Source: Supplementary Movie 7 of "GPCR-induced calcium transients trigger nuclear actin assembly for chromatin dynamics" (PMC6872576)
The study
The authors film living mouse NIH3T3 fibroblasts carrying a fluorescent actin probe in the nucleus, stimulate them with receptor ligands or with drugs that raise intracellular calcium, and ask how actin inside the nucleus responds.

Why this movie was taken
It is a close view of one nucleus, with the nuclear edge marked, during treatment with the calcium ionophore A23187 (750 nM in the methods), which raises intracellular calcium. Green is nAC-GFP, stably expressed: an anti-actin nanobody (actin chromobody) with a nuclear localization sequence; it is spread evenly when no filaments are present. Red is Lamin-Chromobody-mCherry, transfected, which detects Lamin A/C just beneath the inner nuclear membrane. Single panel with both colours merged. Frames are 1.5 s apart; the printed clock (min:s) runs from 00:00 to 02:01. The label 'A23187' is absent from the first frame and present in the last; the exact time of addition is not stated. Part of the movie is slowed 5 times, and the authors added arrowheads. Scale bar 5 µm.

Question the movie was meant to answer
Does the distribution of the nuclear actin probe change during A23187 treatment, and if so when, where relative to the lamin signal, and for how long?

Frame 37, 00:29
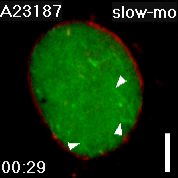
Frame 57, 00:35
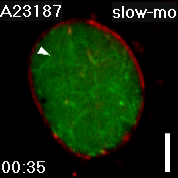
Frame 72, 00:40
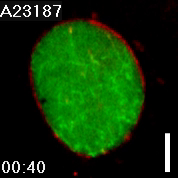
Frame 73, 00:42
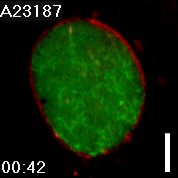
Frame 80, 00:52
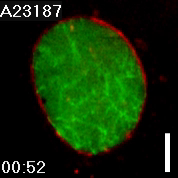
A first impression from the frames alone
A rim-rooted actin filament goes from straight to arched while its base stays put. From 00:31 to 00:35 the thread is a short, nearly straight line running inward from the lamina. At 00:37 it is longer and humped, with its inner part bent over, while its outer end stays at about the same place on the rim. At 00:39 it is still kinked. An anchored filament that keeps elongating against resistance should buckle. That would fit monomers being inserted at an envelope-held formin, so that the filament is pushed inward and the advancing tip is not the growing end. The arrowheads mark tips but do not show which end grows. A second filament meeting the first, or out-of-plane bending, could look the same.

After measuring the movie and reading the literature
Nuclear actin thread kinks, but buckling is unproven
In one mouse nucleus, one actin thread attached at the nuclear edge swings, kinks and, at a single time point, shows a bent inner extension, but its outer part neither bows more nor slides inward, so buckling by growth at the edge is not supported.

The test that would settle this, a z-series or a photomarked filament, cannot be run: the data are a single plane over time. Everything below concerns one thread in one nucleus, with the full arch at 1 of 6 distinct time points, because slow motion repeats each image five times.

When calcium rises, actin threads appear at the lamina and grow inward. The first reader saw one go from straight to arched with its base fixed, and suggested buckling by growth at an envelope-held formin.

Seen: the thread is real and its outer end stays at the rim. At 00:37 an inner limb about 1 um long has contrast 0.47-0.53, against 0.07-0.19 before, 0.05-0.34 after and a null 99th percentile of 0.16. By 00:39 it has largely gone. The thread was not simply straight before: its outer limb tilts from about 10 to 30 degrees by 00:34, and a faint bend is traceable at 00:34-00:35.

Insertion with buckling predicts a growing bow or an inward slide. Bow is 1.08+-0.48 px before, 0.36+-0.24 at the arch and 0.64+-0.26 after. The brightness profile shifts by 0.5 px at most across the arch, whereas a simulated 8 px slide was recovered in 93.5% of trials. Both tests came out against buckling. They are limited: another thread meets the kink, and a crossing would stay still under any model.

Against my own reading, the limb tilts 8 degrees more just as the extension appears, though this mostly returns it to its 00:34 angle; the extension joins smoothly; the earlier inner strand is near noise; and one-time-point pieces are uncommon elsewhere.

Inferred: the arch is most likely a composite of the rim-attached limb and a second strand, or its own continuation, in focus once (about 55%). Tip growth and loss follows (25%), then bending round an obstacle (10%) and insertion (8%). Which end grows is untested.

Bent threads appear in both close-up movies and in Fig. 1, so the shape is ordinary. Most INF2-knockout nuclei in the frames viewed show no obvious threads at that magnification; one irregular nucleus is streaked at 00:15 as focus shifts. None of these can test the rim-rooted change.

The paper shows this thread in Fig. 3b but apparently stops at about 00:31, before the arch, and its text does not discuss bending. What remains is a one-frame kink of unknown cause.

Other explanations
1. Growth at the inner tip, then shortening (about 25%). For: about 1 um gained in 1.5 s, below the 1.5 um/s the authors assume in their simulation, while the outer profile stays still. Against: the gain is lost by the next time point; the new limb has a different direction.
2. Insertion at a rim-held formin with buckling (about 8%). For: fixed rim end; GFP-INF2-CAAX overlaps lamin (Fig. 3a); formins are described as membrane-linked insertional assemblers; tilt changes at f47-f52 and f57-f62. Against: no added bow, no inward slide of the brightness profile where an 8 px slide is detectable, length returns. Caveat: if the knob is a crossing point it stays still under any model and partly drives that correlation.
3. Bending round a chromatin or nucleolar obstacle (about 10%). Movie 2 threads skirt a dark rounded region; none is resolved here.
4. Noise, compression or drift (about 2%). Contrast is several times the null.

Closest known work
PMC6872576 (opened), nearest: the same thread, rooted at the envelope and growing inward. Left over: the tilt, the kink and the one-time-point inner limb, whose cause is unknown.
PMC11549082 (opened, passages): calcium-triggered nuclear actin through SUN2 and INF2; says filaments appear to emanate from the inner membrane; passages read do not treat filament shape.
PMC4506460 (opened, passages): formins as membrane-linked insertional assemblers, the general mechanism proposed, not in the nucleus.
PMC10111394 and PMC5969902 (abstract openings only, not opened): actin bends strongly without breaking; formin-held filaments under tension in vitro.
Searches 12, 13, 19, 20, 25-27 showed no report of buckling of an envelope-rooted interphase nuclear filament, among openly licensed titles and abstracts.

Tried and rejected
Row-maximum tracing of the long first-marked filament as a second buckling test: peaks jumped between the rim and neighbouring threads. Crops of four other rim regions (Fig. 3b magenta, yellow and cyan, plus the left flank): merge with the bright rim or are hidden by arrowheads; 0 of 4 usable. One-time-point ridge count: pieces of 7 px or more are uncommon (0-1 per time point), which speaks mildly against routine flicker; the f62 inner limb itself registers only as a 5 px piece, so the count decides nothing. Bow at f37, f47 and f72 has errors of 0.8-1.2 px and was not used. Absolute intensity: rejected because display or focus changes between frames.

